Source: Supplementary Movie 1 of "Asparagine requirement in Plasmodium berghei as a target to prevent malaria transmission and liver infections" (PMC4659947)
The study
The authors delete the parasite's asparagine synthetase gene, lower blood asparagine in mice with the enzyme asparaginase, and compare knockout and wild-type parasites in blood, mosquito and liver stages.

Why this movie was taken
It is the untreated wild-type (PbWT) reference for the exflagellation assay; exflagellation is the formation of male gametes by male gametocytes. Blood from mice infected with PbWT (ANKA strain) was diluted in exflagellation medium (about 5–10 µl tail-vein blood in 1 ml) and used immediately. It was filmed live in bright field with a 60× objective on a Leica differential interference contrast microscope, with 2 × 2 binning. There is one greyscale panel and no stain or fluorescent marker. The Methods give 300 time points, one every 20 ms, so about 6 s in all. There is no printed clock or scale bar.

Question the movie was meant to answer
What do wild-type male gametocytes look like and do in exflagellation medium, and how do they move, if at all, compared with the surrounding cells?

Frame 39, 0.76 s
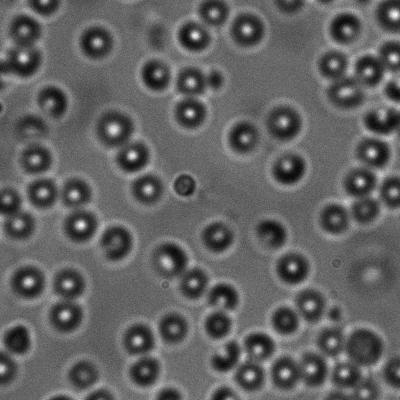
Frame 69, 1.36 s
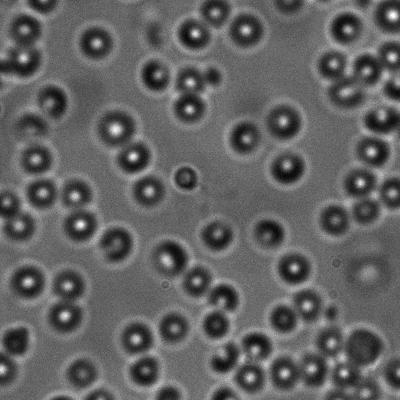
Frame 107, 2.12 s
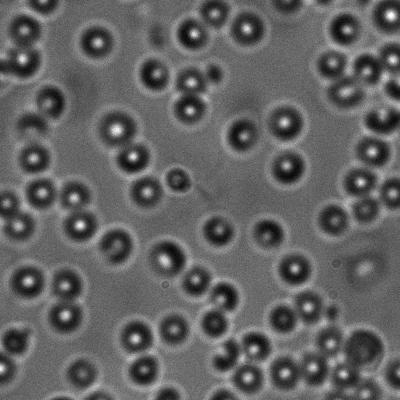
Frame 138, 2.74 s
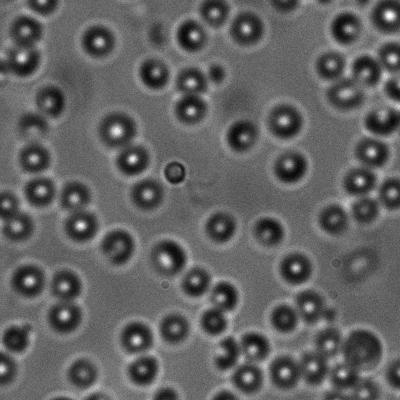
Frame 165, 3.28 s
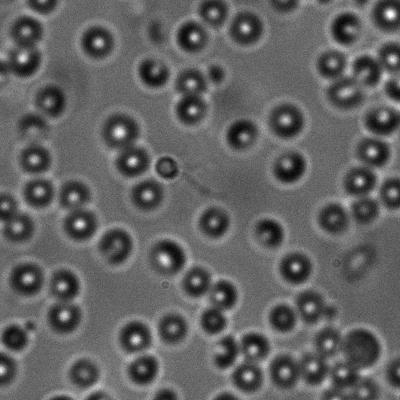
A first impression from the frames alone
The body advances away from its gametes, which raises the question of which gamete end is held and which way the bends travel. Frames: during the main travel the filaments trail on the side opposite the net motion, so any thrust they supply pushes the body. Established: many axonemes send bends from base to tip, and earlier work cited in the notes reports that the basal-body end emerges first in P. berghei. Inference: if the basal end were distal and bends ran from base to tip, bends would run toward the body and should tend to pull it toward the gametes. The observed direction would instead fit bends running outward from the body (basal end held, or tip-to-base waves on a basal-end-first gamete), steric pushing, or flow carrying the body. The movie does not resolve bend direction, so this is a testable discrepancy and not a demonstrated reversal.

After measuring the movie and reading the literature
A drifting malaria parasite trailing its beating gametes
In one movie, one male malaria parasite moves away from its beating gametes, but the few other cells that move there go roughly the same way, so the motion need not be driven by the gametes and does not show that they are held the wrong way round.

A male malaria parasite sheds gametes that are almost pure flagellum. The first reader saw the parent body travel away from its attached gametes and asked whether that clashes with basal ends emerging first. Two decisive tests cannot be run here: flow at the parasite's own height, and a basal-body label. A third, matching the body's velocity to a loose cell's over short windows, came out mostly against tight co-drift.

The travel is real, in one parasite in one movie. Between frames 60 and 165 the body moved about 22 px up and left while the strands trailed to the lower right. Of 71 tracked objects the median movement along that path was 0.8 px, so it is not stage drift.

The travel is not unique to the parasite, but it is the largest. Six other objects moved over 6 px, and six of six had a component along the body's path, from 4 to 17 px. A loose, defocused cell covered 51-69% of the body's along-path distance depending on the tracker, and its whole-movie displacement is similar. Against this, short-window velocities barely correlate, speeds differ early in the movie, and three nearby cells moved slightly the other way. In Movie 4, three of three loose objects share the body's leftward motion but not its downward part. Drift is therefore a likely contributor, of unknown size.

I made the kymographs the reader asked for. The strand swings at about 3 and 7 Hz, largely as a stiff rod. In frames 75-195 the far part leads the near part by about 0.5 ms per pixel (0.8 in lab coordinates), intervals excluding zero; rigid-swing controls gave none. Curvature agrees in frames 105-165 only. Frames 60-105 lean the other way without significance, and two of twelve settings removed the effect in frames 105-165. So bends, where readable, lean toward the body. That fits a distal basal body with ordinary waves, and is opposite to the reader's outward bends. If real, it leaves thrust a poorer explanation of the travel, but it rests on one strand.

The source paper's figures that I opened count exflagellation centres and later stages, not motion. The nearest work already places basal bodies at distal tips of attached gametes.

Conclusion: the observation holds. Its cause cannot be told from this movie, and nothing here requires a reversed gamete. Beads at the parasite's height, faster frames and a labelled basal body would decide it.

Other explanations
1) Net push from several gametes or out-of-plane beating, polarity ordinary: about 25%. For: body outruns every other object; more than one strand in frames 134-141. Against: not separated from drift.
2) Steric pushing or contact with neighbouring cells: about 12%. For: strand tips lie next to a red cell. Against: that cell moves with the body (-4.4, -12 px), not backward.
3) Outward-running bends or basal end held at the body: about 7%. For: trailing strands; frames 60-105 give a positive, non-significant slope. Against: negative slope in 75-195; published distal basal bodies.
4) Stage drift or tracking artefact: under 1% (median object movement 0.8 px).
For the phase lead alone, an artefact of body rocking, strand overlap or projection: about 40%; it comes from one strand in one movie. If the inward bends are real, they make the travel away from the gametes harder, not easier, to explain by thrust.

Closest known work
Nearest: PMC4441282 (opened). P. berghei gametes leave basal body first and SAS-6-myc sits at distal tips of exflagellating gametes; adherence to red cells noted. Same: polarity of attached gametes. Differs: fixed label, no bend direction or body travel in the passages read. Left as new: only a tentative live phase lead from one strand, and the drift comparison.
PMC10719364 (opened): basal bodies protrude first; electron microscopy.
PMC4150949 (opened): free gametes beat at about 5 or 1 per second; vigorous beating in exflagellation.
PMC2944832 (opened): beating drives the axoneme outward from the residual body; free-gamete frequency, amplitude and speed.
PMC9536576 (abstract only): tip-to-base waves in Trypanosoma brucei.
Wilson et al. 2013 on microgamete waveforms: known to me from memory and cited in PMC4441282; not found, not checked.

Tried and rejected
Claim that drift supplies most of the motion: withdrawn after a check. Whole-window curvature cross-correlation and FFT: inconclusive though synthetic waves were detected. First trace: far end leads by about 5 ms at 75-195, but lags the other way in frames 50-105. Broad shadows as flow tracers: confounded by cells. Movie 2 polarity: filaments too faint; one control track there failed (score 0.35).

